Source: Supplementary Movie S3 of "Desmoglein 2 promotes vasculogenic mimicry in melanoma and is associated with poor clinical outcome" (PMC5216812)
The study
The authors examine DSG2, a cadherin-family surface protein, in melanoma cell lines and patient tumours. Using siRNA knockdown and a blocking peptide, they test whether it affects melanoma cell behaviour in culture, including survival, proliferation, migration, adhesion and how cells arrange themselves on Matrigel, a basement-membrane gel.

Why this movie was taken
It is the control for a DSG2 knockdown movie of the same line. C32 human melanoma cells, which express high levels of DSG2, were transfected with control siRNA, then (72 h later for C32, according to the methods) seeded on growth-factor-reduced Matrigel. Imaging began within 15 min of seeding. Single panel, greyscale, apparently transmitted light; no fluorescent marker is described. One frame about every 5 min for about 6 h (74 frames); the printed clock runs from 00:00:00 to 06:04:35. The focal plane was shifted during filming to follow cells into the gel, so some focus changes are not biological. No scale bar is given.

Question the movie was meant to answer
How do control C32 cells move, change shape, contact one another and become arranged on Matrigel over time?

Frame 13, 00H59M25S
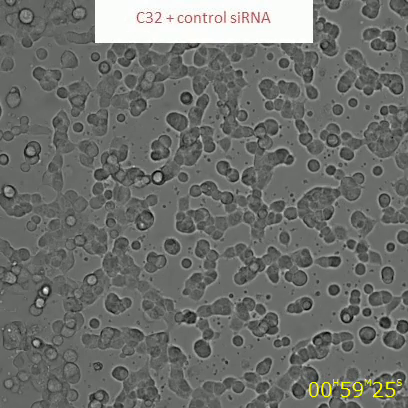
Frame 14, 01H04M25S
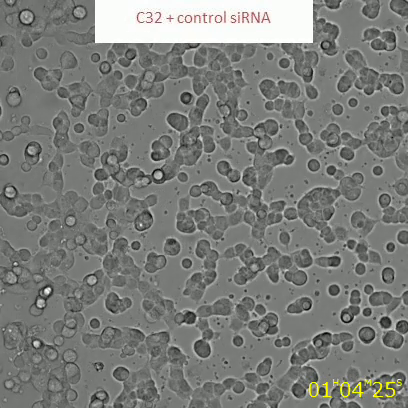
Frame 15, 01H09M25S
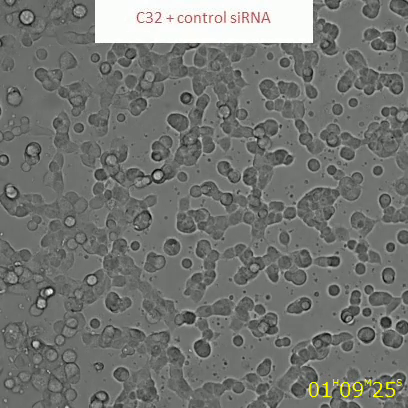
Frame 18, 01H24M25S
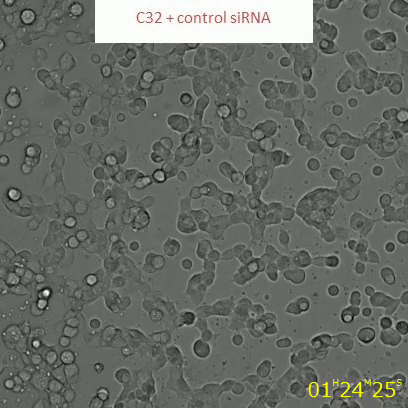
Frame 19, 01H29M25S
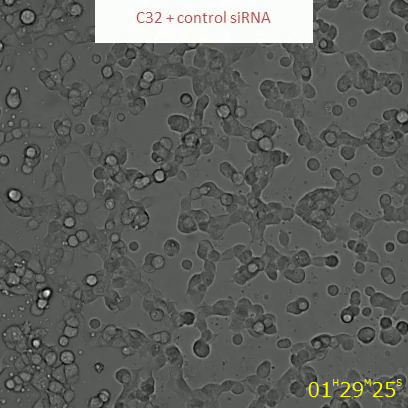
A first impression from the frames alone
A long-dormant rounded, granular cell polarises and is gathered in hours later. What seems to be the same cell tapers early, rounds into a granular sphere by about 00:59, and stays near one spot for more than 2.5 h. It then becomes teardrop-shaped along a thread and ends almost against the dense sheet. The notes treat its early rounding and its later reeling-in as separate events. If they are one cell, granular rounding is not simply death: the cell may have kept a competent cortex and surface adhesion, or a living neighbour may have dragged a passive cell. That distinction is inference. It matters because loners could be a reserve that threads recruit.

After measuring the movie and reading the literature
Two joined melanoma cells follow a thread
A lone granular ball of melanoma on gel, which had looked like one resting cell, is really two cells that came together in the first hour; it later drifts and then moves faster towards the nearby cell sheet along a thin thread, although whether the thread does the pulling was not tested.

What could not be tested comes first: the thread was not cut, force was not measured and no dye reports viability. Towing is therefore an inference.

The first reader asked whether a granular ball of melanoma alone on the gel is the same cell that is later drawn into the sheet. It is the same object, followed through frames 2-74, but not one cell. For the first 35 minutes there are two, a small dark sphere and a larger pale one. They touch at frame 9, form the tapered drop the reader noticed at 10-11, and are one round body with a dark cap by 13 (about 85 and 165 px2 before, about 210 after; a nearby single cell kept 79-85). Whether one lies on or inside the other cannot be seen.

Nor was it fully dormant. It was nearly still until about 1 h 54, then crept towards the sheet at about 4.5 px/h, while its neighbour at the edge withdrew faster, so their distance rose from 20 to 27-28 px before falling to 17. A thread is plain by eye from about 3 h 29 to 3 h 44 and above the empty mirror strip from about frame 48. The body became a teardrop along it, and its speed relative to the nearest loner rose to 6 and then 9 px/h. Seven of 8 isolated round objects moved 4.0-9.5 px in frames 36-74 against about 24 for the body; one moved 19.7 px and is unexplained.

One similar event is in the DSG2-knockdown C32 movie: a spike on the sheet cell, then a bridge to a detached cluster that moves towards it. Its speed rose before the bridge was visible and did not rise after, which counts against a simple tug. Two tethered bodies, chosen by eye, are the whole count.

The likeliest account is a doublet linked to, and at least partly drawn in by, a process of the sheet, with the early creep due to an unseen link or local gel flow. Crawling by the doublet and passive towing of a partly dead body stay open, so 'granular rounding is not death' is untested.

The passages, Figures 4 and 5 and supplement pages that I read do not report it; the plotted tracks stop at 2 h. The nearest opened paper, PMC5338862, shows melanoma aggregates in 3D Matrigel drawn together by projections and contracting cables. What remains new is only the setting: a thin thread, a gel surface, six hours.

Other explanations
1. One dormant cell that re-polarises: the single cell is contradicted by frames 2-13. Activity of a partner is open: notch at frames 39-41 and lobes at 71-74; one S4 single cell becomes a spindle late. 20% that the doublet's own process supplies much of the pull.
2. Dead or dying body towed passively: no dye, so open. Smooth outline and steady size for hours speak mildly against. 25% that at least one partner is dead.
3. Local gel flow or convergence without a thread: the nearest loner, 15-20 px away, moved only 5.4 px, mostly downwards, which speaks against, but the flow at the body itself could not be measured independently and one loner of 8 moved 19.7 px. 15% as main cause; likely a contributor, especially in frames 24-46.
4. Sheet advance closes the gap: rejected; the edge neighbour retreated and the body followed.
5. Different cell replaced it: rejected, continuous. 2%.
6. How the two cells joined: stacking or compaction 65%, cell-in-cell or engulfment 30%, fusion 5%; the volume match does not separate these.

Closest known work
Nearest: PMC5338862 (opened in passages). Melanoma in 3D Matrigel: single cells and small aggregates coalesce straight after gelation; a facilitator's projection and a probe cell from the large aggregate meet, a cable forms and contracts, and the small aggregate is drawn in; in one example the small aggregate moves before the cable forms. Same: melanoma, projection then approach, movement starting before the link. Different: embedded cells, biopsy-derived culture for the cable example, around 140-190 h, multicellular cable. What is left as new: one thin thread, on a gel surface, within 6 h, in C32, and a body that was itself made from two cells.
PMC4366230 (opened in passages): facilitators and probes in several tumour lines including a melanoma; contact, contraction, smaller aggregate moves. Days, not hours.
PMC5624876, PMC9102690 (search abstracts only): entosis, relevant only if the merger is cell-in-cell.
PMC8254274 (abstract only): CD36 in melanoma vasculogenic mimicry; the part shown does not mention this.

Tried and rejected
Template tracking from wrongly placed seeds failed and lost the body; replaced by a radial-symmetry fit. Granularity by high-pass standard deviation follows focus, as the control cell shows: no granularity trend claimed. Late area shrinkage (67-74) is shared by the control cell (46 to 34-38 px2 is the control-side body count's range in a check only approximately) and treated as defocus. Thread contrast before frame 48 does not clearly beat the mirror strip. Local-flow windows include the object itself, so they are not an independent control; around the 19.7-px loner they gave only 6.4, 6.3 px, so its long path is unexplained. Frame 1 could not be segmented. 'Tethering, rather than granularity, goes with being gathered' from my first version is withdrawn as a general statement: 2 tethered bodies and an unblinded choice.

